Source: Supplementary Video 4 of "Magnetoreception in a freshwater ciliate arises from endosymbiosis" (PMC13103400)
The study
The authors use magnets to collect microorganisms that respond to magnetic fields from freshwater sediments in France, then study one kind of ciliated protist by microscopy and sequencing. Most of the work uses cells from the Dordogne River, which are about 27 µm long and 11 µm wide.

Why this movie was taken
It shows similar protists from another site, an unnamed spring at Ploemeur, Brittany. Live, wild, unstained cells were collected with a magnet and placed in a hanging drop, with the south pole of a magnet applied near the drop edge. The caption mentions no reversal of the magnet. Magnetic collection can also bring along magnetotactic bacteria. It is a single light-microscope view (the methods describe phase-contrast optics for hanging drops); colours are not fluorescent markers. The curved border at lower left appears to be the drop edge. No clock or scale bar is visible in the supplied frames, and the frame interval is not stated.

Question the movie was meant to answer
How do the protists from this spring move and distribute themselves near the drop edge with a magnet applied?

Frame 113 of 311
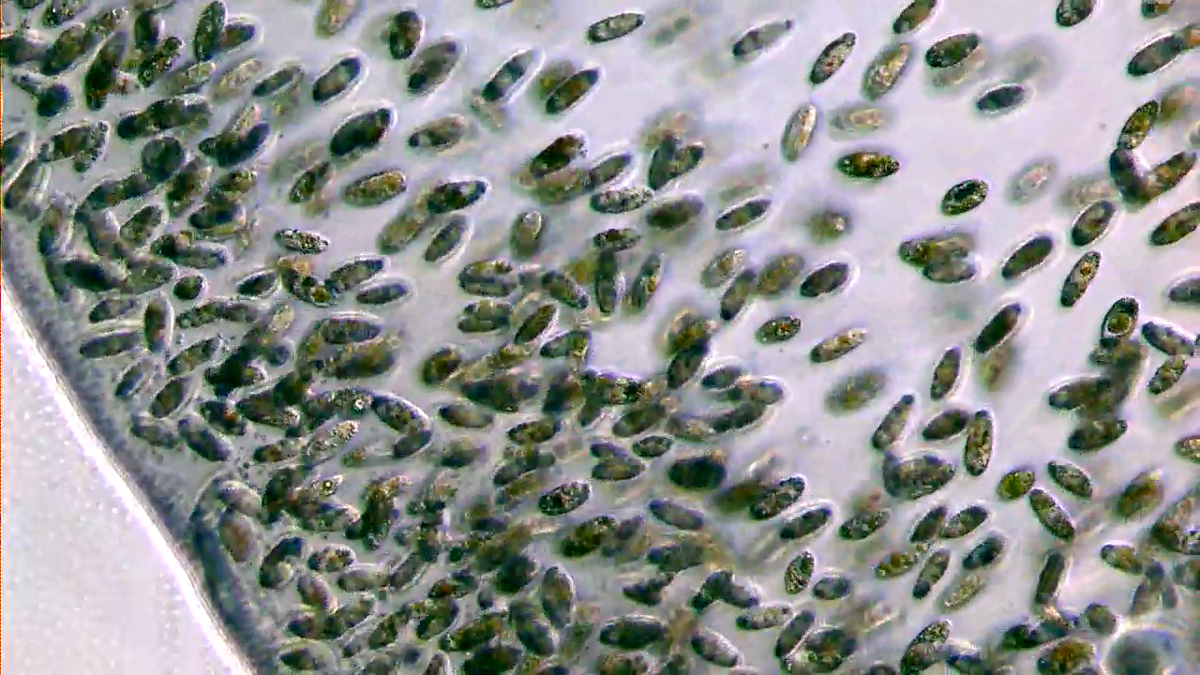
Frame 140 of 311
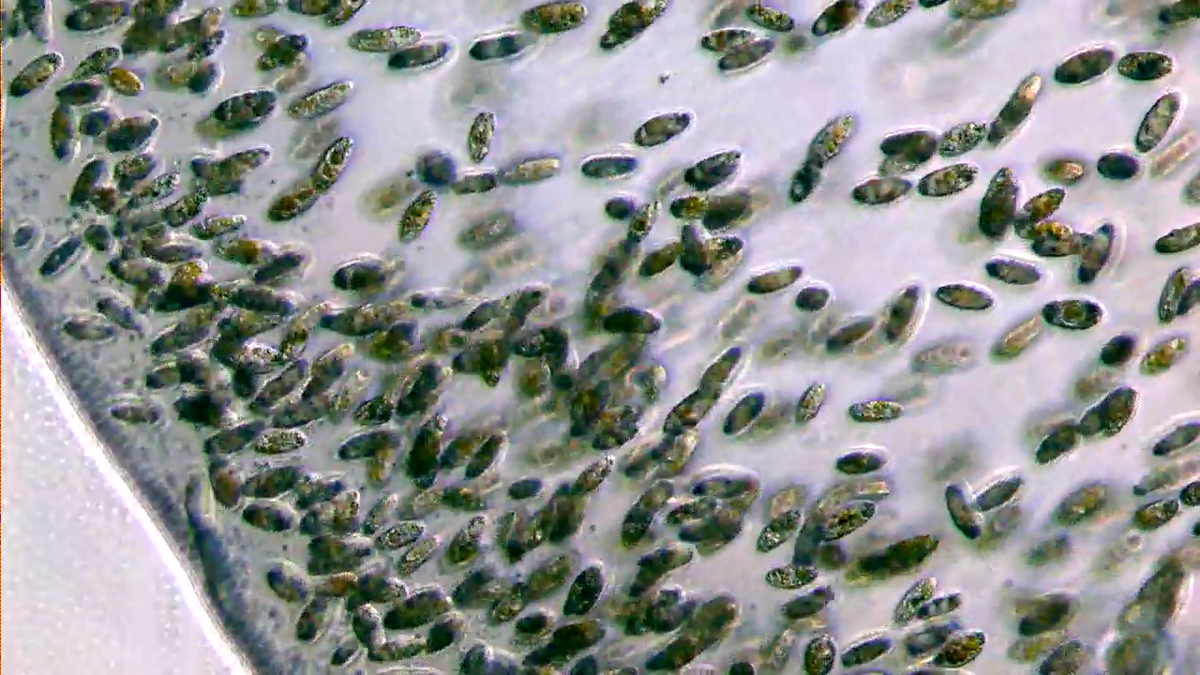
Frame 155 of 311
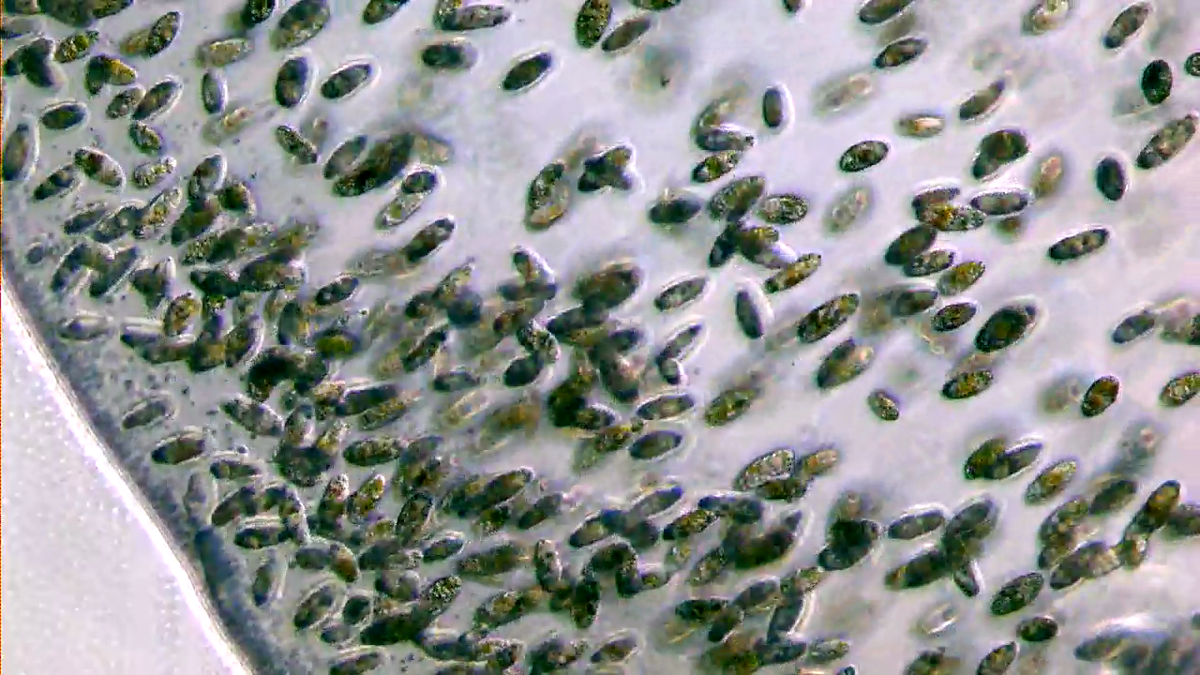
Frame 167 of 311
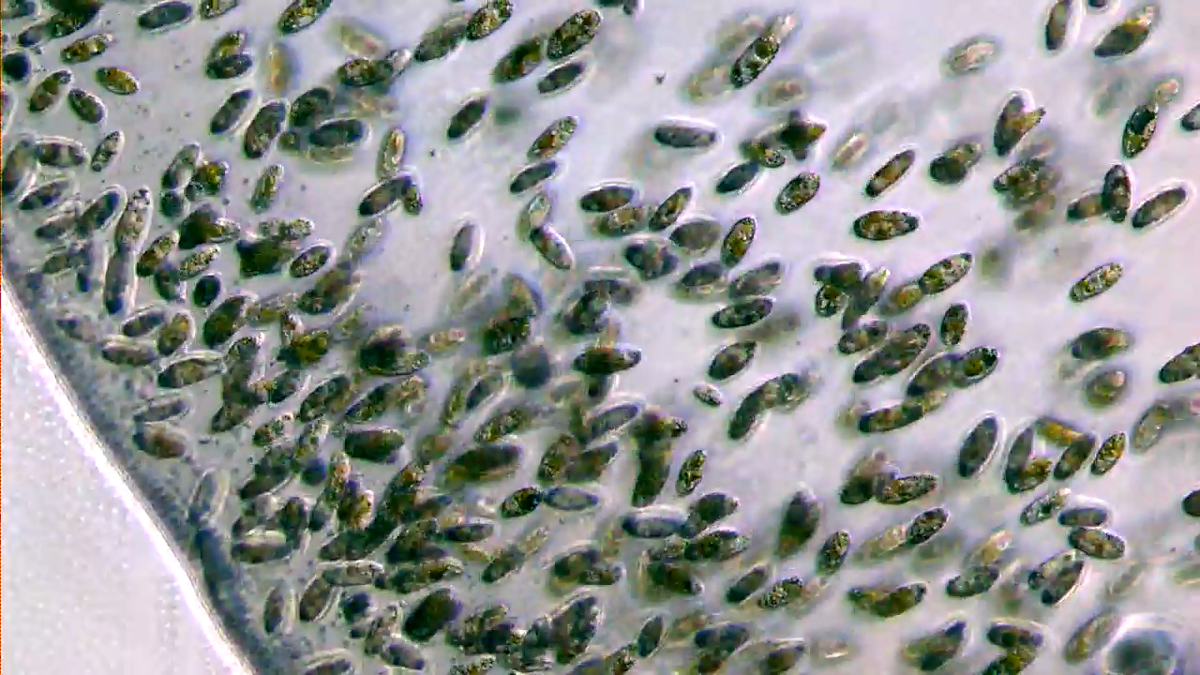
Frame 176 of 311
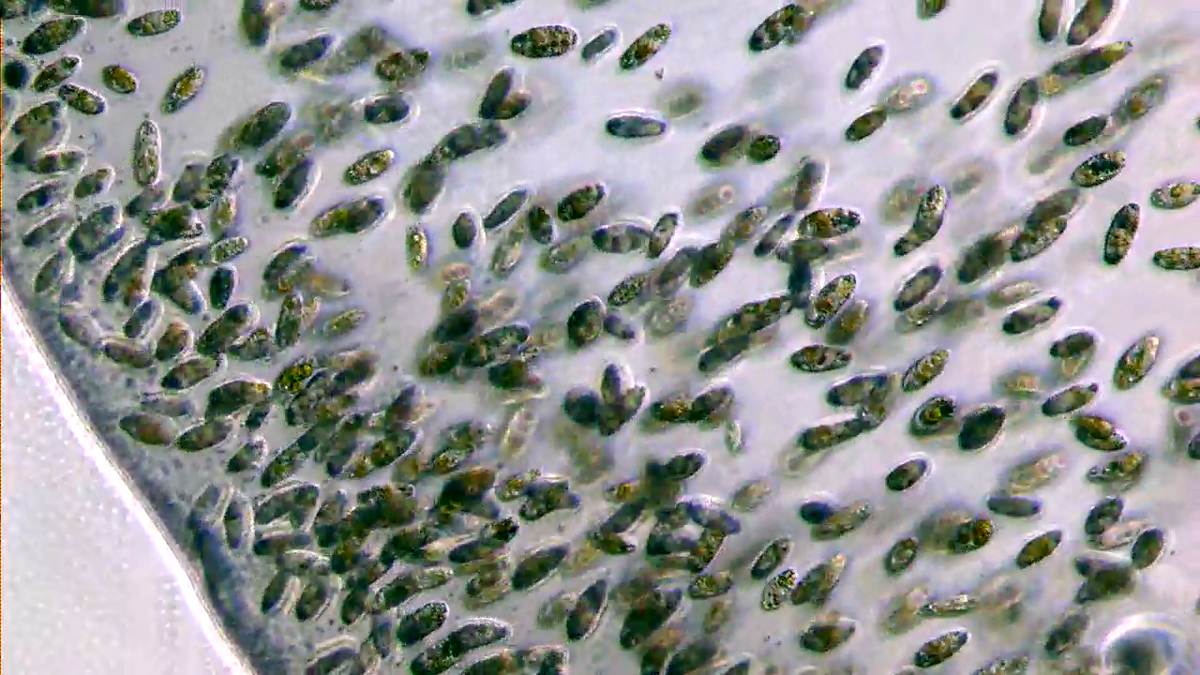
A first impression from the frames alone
Inward runs look faster than edgeward ones, although the magnet is at the edge. In many opposed pairs I followed, the protist leaving the edge covers about twice the distance or more of the one approaching it in the same interval: about two body lengths against one at 160-167, 189 and 197, four against two at 284-297, and two against less than one at 302-311. The single reversing cell at 242-258 has the same bias. A slow approach and a quick withdrawal could let a crowd stay near the edge with two-way traffic, if cells spend longer in the slow state. Known back-and-forth excursions of multicellular magnetotactic prokaryotes make this worth testing in a protist. Counterexamples exist (an edgeward cell at 228 covers about two lengths), my choice of cells may be biased, and a weak inward flow could add to inward speed.

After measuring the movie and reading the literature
Magnetic ciliates leave the magnet's edge faster
In one movie of ciliates crowded near a magnet, cells swimming away from the drop edge move about one and a half times faster than cells swimming toward it; whether one and the same cell switches between these speeds could not be shown.

The strongest form of this finding, that one ciliate leaves the drop edge fast and returns slowly, is not shown. My first tracker seemed to show it in 68 of 91 tracks, but pictures of those reversals revealed hand-overs between overlapping cells, and a stricter tracker of isolated cells found no track with a sustained run both ways.

The weaker form is solid in this movie. Among isolated cells, 81 moving inward had a median of 11.0 px/frame and 68 moving edgeward 6.3. Two other measurements agree in sign, and the bias appears from the first frames. It grows with distance from the edge and nearly vanishes within 200 px. Kymographs also show shallower, faster inward streaks.

A stationary camera and nearly still specks (-0.1 px/frame; also) argue against drift and flow; the speck test recovers only part of an added flow, and other depths are unsampled. Crowding may slow arrivals. Inward tracks also outnumber edgeward ones, although the profiles do not clearly empty, so some edgeward cells are missed. For that reason the idea that slow returns maintain the crowd cannot be tested here.

The likeliest biology is escape motility, with the body held by the field and the cell backing out quickly. In favour, the darker pole faces the edge in 55/81 inward and 50/68 edgeward isolated cells. Against, the paired pole test was null (11 same, 8 flipped), only 4 of 10 inward runs slowed, and shading could contribute. Backward swimming, ciliary reversal and any oxygen trigger are untested.

The bias does not repeat. In Dordogne cells before field reversal, edgeward cells were slightly faster (6.5 v 5.6, p=0.004), and a rotating-field movie showed no difference. The same tracker still found the bias in a degraded copy of this movie, so the negative is not simply lack of power. Site, crowding and edge chemistry all differ.

The paper names 'ping-pong motion', and its caption says 'long run and reverse', but I found no speeds. In multicellular magnetotactic bacteria the asymmetry is established: jumps at 26.6 and returns at 7.6 µm/s, eliminated under oil, and faster backward than forward swimming without turning. What remains new is a directional speed difference in a ciliate population, in one movie. A sparse drop followed cell by cell, with and without oil, would decide it.

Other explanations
1. Different cells or depths (about 20%): fast cells caught while leaving, slow ones while returning, perhaps at another depth. For: unbalanced sampling, 0 clean same-cell reversals. Not excluded.

2. Crowding and collisions slow edgeward cells (about 15%). For: speed and bias shrink near the edge; the field is crowded. Against: bias is largest in the open zone beyond 600 px.

3. Background inward flow (about 10%). About 1.5-2.4 px/frame is needed (half the speed gap). Specks beyond 250 px move at median -0.13 px/frame (176 tracks; 0 after shuffling), but the test recovers only part of an added flow (1.7 px/frame moves the median to +0.51). Looser specks: -0.16 to -0.30. Visible specks stay almost still at frames 67-87, though they could be stuck to glass or lie at another depth. An early strict detector gave 41 tracks with mixed signs.

4. Tracker selection (about 5%). Against: three detectors agree on sign, and the same tracker shows no inward bias in Video 1.

5. Magnetic pull toward the magnet has the wrong sign (inference).

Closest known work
Nearest: PMC11480751 (opened), multicellular magnetotactic prokaryotes in a hanging drop with a magnet: jumps away from the air-water interface at 26.6 µm/s, returns at 7.6 µm/s; an oil cover eliminates jumps. Same: geometry and sign of the speed asymmetry. Differs: bacterial colonies, followed individually, ratio about 3.5, oxygen tested.

PMC7175107 (opened), review: ellipsoidal magnetoglobules swim backward without turning, with higher instantaneous velocity than forward. Same sign; bacteria.

PMC13103400 (source, opened): names ping-pong motion in this ciliate; no speeds found.

PMC4052044, PMC8208649: search results only, Paramecium backward avoidance.

Left as new: a population speed difference by direction in a magnetotactic ciliate, in one movie.

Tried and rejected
Withdrawn: the within-cell paired result, contaminated by hand-overs, and the reversal-aligned averages and strips for the same reason. Withdrawn: 'no visible turn at reversal'; the body axis could be measured in only 9 of 50 candidate reversals (0 of 9 exceeded 60 degrees), a selected set. Pole test paired: 11 same, 8 flipped. Deceleration as a rule: 4/10. Flow subtraction on the paired tracks: inward faster 46/75 at 0.5, 36/75 at 1.15 px/frame. Video 1 after field reversal: only 4 edgeward cells, no comparison. Stage drift or splices: none. The reader's named pairs and the cell at 242-258 were not individually relocated. One script returned nothing.

